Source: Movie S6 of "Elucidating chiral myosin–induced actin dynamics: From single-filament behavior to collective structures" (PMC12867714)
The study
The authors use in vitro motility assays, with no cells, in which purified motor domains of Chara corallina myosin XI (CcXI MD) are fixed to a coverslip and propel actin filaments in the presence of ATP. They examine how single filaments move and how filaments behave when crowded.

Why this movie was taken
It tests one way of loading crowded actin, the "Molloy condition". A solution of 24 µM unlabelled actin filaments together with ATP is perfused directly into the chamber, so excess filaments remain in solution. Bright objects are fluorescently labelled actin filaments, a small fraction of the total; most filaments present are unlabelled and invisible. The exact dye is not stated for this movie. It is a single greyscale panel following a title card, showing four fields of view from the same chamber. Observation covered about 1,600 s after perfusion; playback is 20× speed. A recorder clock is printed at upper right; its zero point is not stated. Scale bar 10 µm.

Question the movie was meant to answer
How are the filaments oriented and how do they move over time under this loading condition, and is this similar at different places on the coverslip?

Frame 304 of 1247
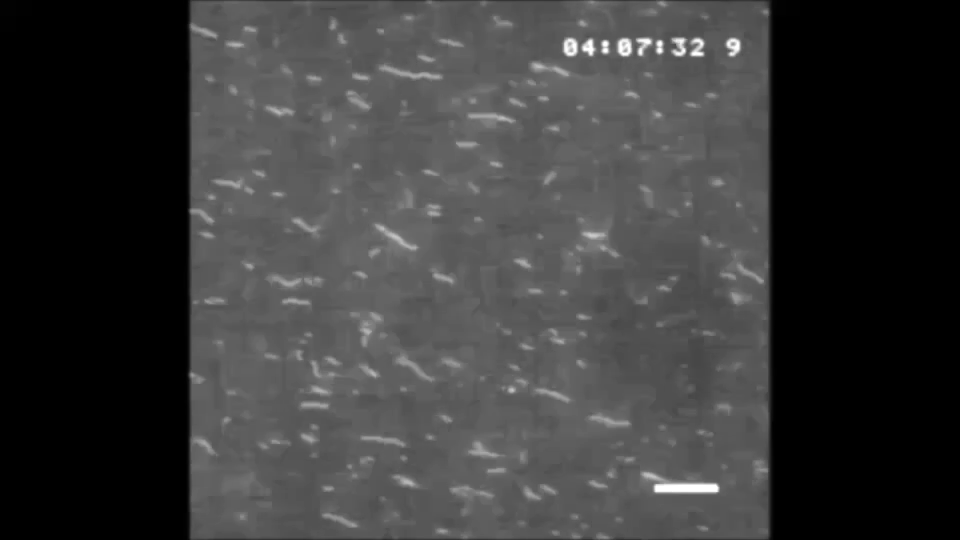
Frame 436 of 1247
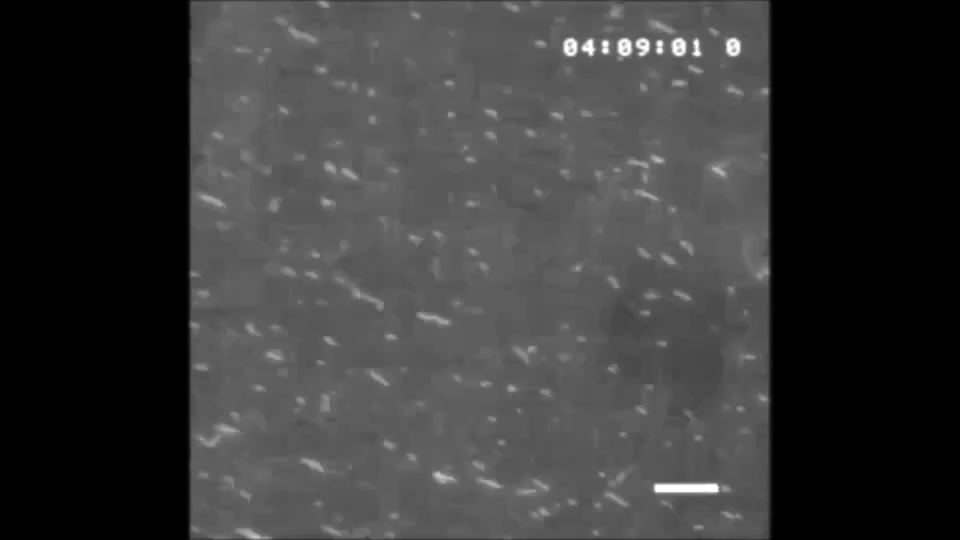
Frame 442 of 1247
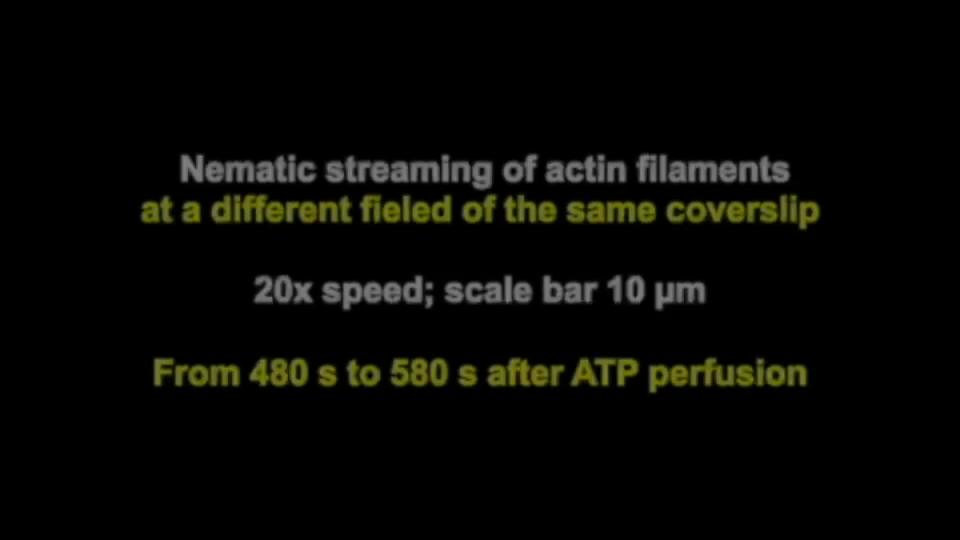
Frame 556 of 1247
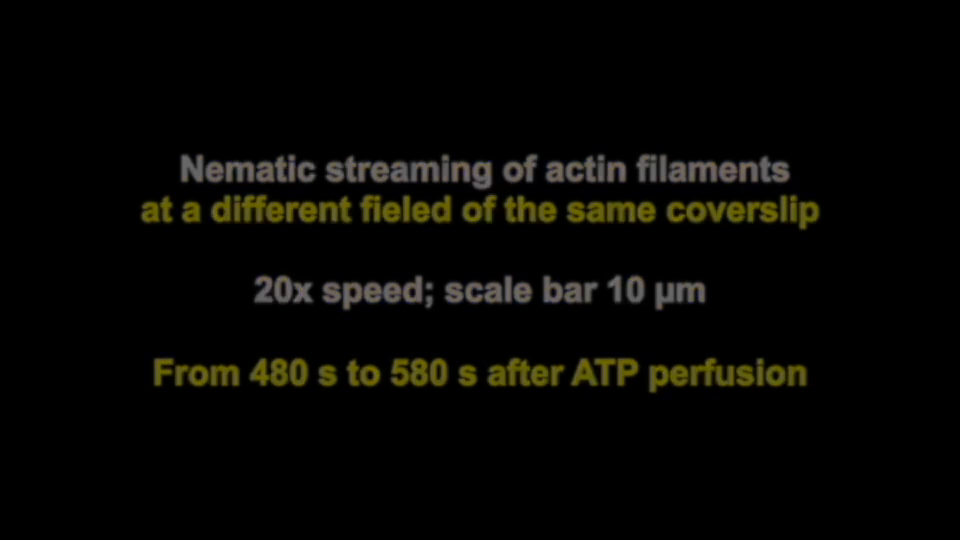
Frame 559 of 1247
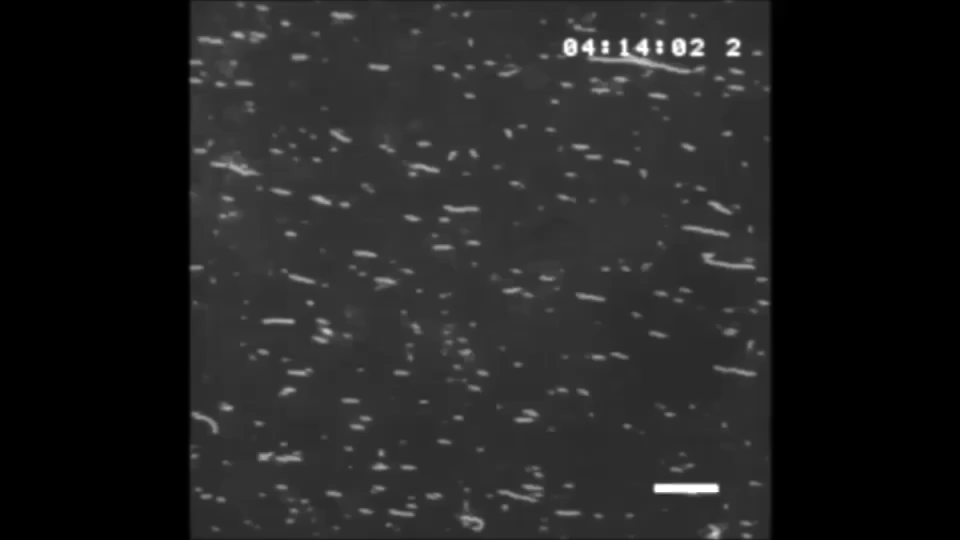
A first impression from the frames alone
The axis barely turns, although isolated filaments on this motor curve clockwise. My summary records that sparse filaments on this motor domain travel along clockwise curves (Movie S1). Two-way traffic cannot cancel that tendency: if filaments of both polarities turn clockwise, the shared axis should also turn clockwise. Yet the axis holds through each window, with only about 3° of turning measured over 88 s in the first field. The crowd therefore seems to suppress chiral turning, not average it away. Inference: confinement by unlabelled neighbours or the actin mesh above resists the turning, and any remaining chirality might appear as a very slow rotation of the axis in one sense.

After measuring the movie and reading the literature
Crowding nearly stops actin's clockwise turning, not entirely
Actin filaments that circle clockwise when alone run almost straight when crowded, while the direction shared by the crowd crept clockwise by one to four degrees per minute in all four places filmed, for a reason not yet tested.

The cause of what follows is untested: no achiral motor, density series or reversed inflow was filmed, and free filaments were not filmed in this chamber.

Alone on this plant myosin, actin filaments circle. In Movie S1 I tracked 99 and found 16.5 degrees of turning per µm, 97% clockwise, matching the paper's 18 ± 6.3. In the crowded chamber of Movie S6, displacements fall mainly into two opposite lobes in 4 of 4 fields, and path curvature stays within about 0.13 degrees per µm of zero in all 8 field-by-direction sets. That linker favours straight paths. Counted without linking, 45-60% of tracers lie within 20° of the axis and 1-2% at 20-40°, but 3-13% lie farther off and some 20-30% are unaccounted for. Each direction is straight on its own, so opposing streams are not hiding a turn. The reader's central claim, suppression rather than averaging, stands.

The axis is not quite still. In 4 of 4 fields it creeps clockwise, by 3.8, 1.4, 2.0 and 1.7 degrees per minute, in 35 of 36 sub-regions and for both travel directions. This is 400 to 1,200 times slower than free curvature predicts, so it does not refute the reader and matches the slow, one-sense rotation the reader raised. Other estimators agree in sign but vary in size, and the orientation-only one cannot tell fields 3 and 4 from zero.

Three other movies with clear streaming, S5, S4 and S17, turn the same way, but each lasts about half a minute. S7 started clockwise and then swung back while melting; I do not count it. Density alone does not order the rates, since S17 is slower than S4.

My preferred account is inferred: filaments bend only at the tip because motors peg the body, as the paper argues, so neighbours that guide the tip can hold the course, and a small remainder turns the layer. S5, washed of unbound actin, has equally compact lobes, so a mesh above seems unnecessary. The main rival, relaxation from the inflow axis, stays open: four preparations sharing a sign is weak evidence (1 in 8 by chance), and the S6 fields show no progression with time.

The paper states that alignment and crowding suppress ring closure, and its Fig. S6 shows stills with schematic arrows. I found no crowded-tracer curvature and no axis-time plot. FtsZ filaments lose chirality at high density in the same way. A slowly rotating kinesin-microtubule nematic is recalled from memory only. A new case of a known kind.

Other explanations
1. Two-way averaging hides the turning: excluded; each direction alone is straight and both turn the same way, 8 of 8 sets. 0.02.
2. Axis held by inflow alignment or by the actin mesh above (the reader's alternative cause). For: the paper credits inflow for the initial axis and bulk actin for nematic stability; S6 drift is the slowest. Against: washed S5 also shows compact lobes, but I did not measure its track curvature. Sole cause 0.12; contributing 0.5.
3. Drift is relaxation from the inflow axis, residual flow or a fixed chamber geometry, unrelated to chirality. For: the fastest S6 field is the earliest; all other clips except S7's later part are early after perfusion. Against: drift persists at 1,510-1,610 s; a shared sign in 4 preparations, but chance alone gives 1/8 (two-sided). 0.4.
4. Artefact. Bleaching-shifted sampling and tracker bias were tested: sign survives position terms, sub-cells and unlinked estimators. Camera rotation was not tested. 0.08.
5. Less chiral motors in this chamber: curvature depends on motor density, not found stated for S6. Free filaments were not filmed in this chamber, so the exact-conditions control is missing; a loss of about 100-fold or more is hard to explain this way. 0.05.

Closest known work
Nearest opened: PMC10709145 (Dunajova 2023, FtsZ; passages). Same: isolated filaments follow clockwise curves, rings at intermediate density, nematic order at high density as filaments straighten. Differs: treadmilling on a membrane, straightening by sterics plus activity. Left as new here: a measured loss of trajectory curvature for myosin-driven actin, and a slow same-sense axis drift, which I did not meet in the passages read.
PMC12867714 (source, opened): same data; ring suppression stated, neither measurement found.
Kim, Teizer and colleagues, Soft Matter 2018, large-scale chirality in a kinesin-microtubule layer: recalled from memory, not found in PMC, not opened. As I recall, the nematic rotates slowly as a whole, counterclockwise, traced to filament curvature. If right, the drift too has a precedent.
PMC9894751 (seen in search, not opened): microtubules gliding within a passive actin nematic.

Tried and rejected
Cancellation between directions: rejected. Bleaching-weighted sampling as source of drift: rejected. Mesh above as necessary cause: not supported by S5 lobes. Density as the single control of drift rate: not supported, S17 is slower than S4. Cumulative rotation: field axes are 19, 8, 35 and 21° at about 2, 9, 16 and 26 min, no steady progression; places differ, so long-term rotation is neither shown nor excluded. S7 as a repeat: window chosen after the fact, low coherence, later reversal. Field 3 curvatures of opposite sign by direction (-0.13/+0.07): fits a curved lane pattern rather than chirality, an inference.

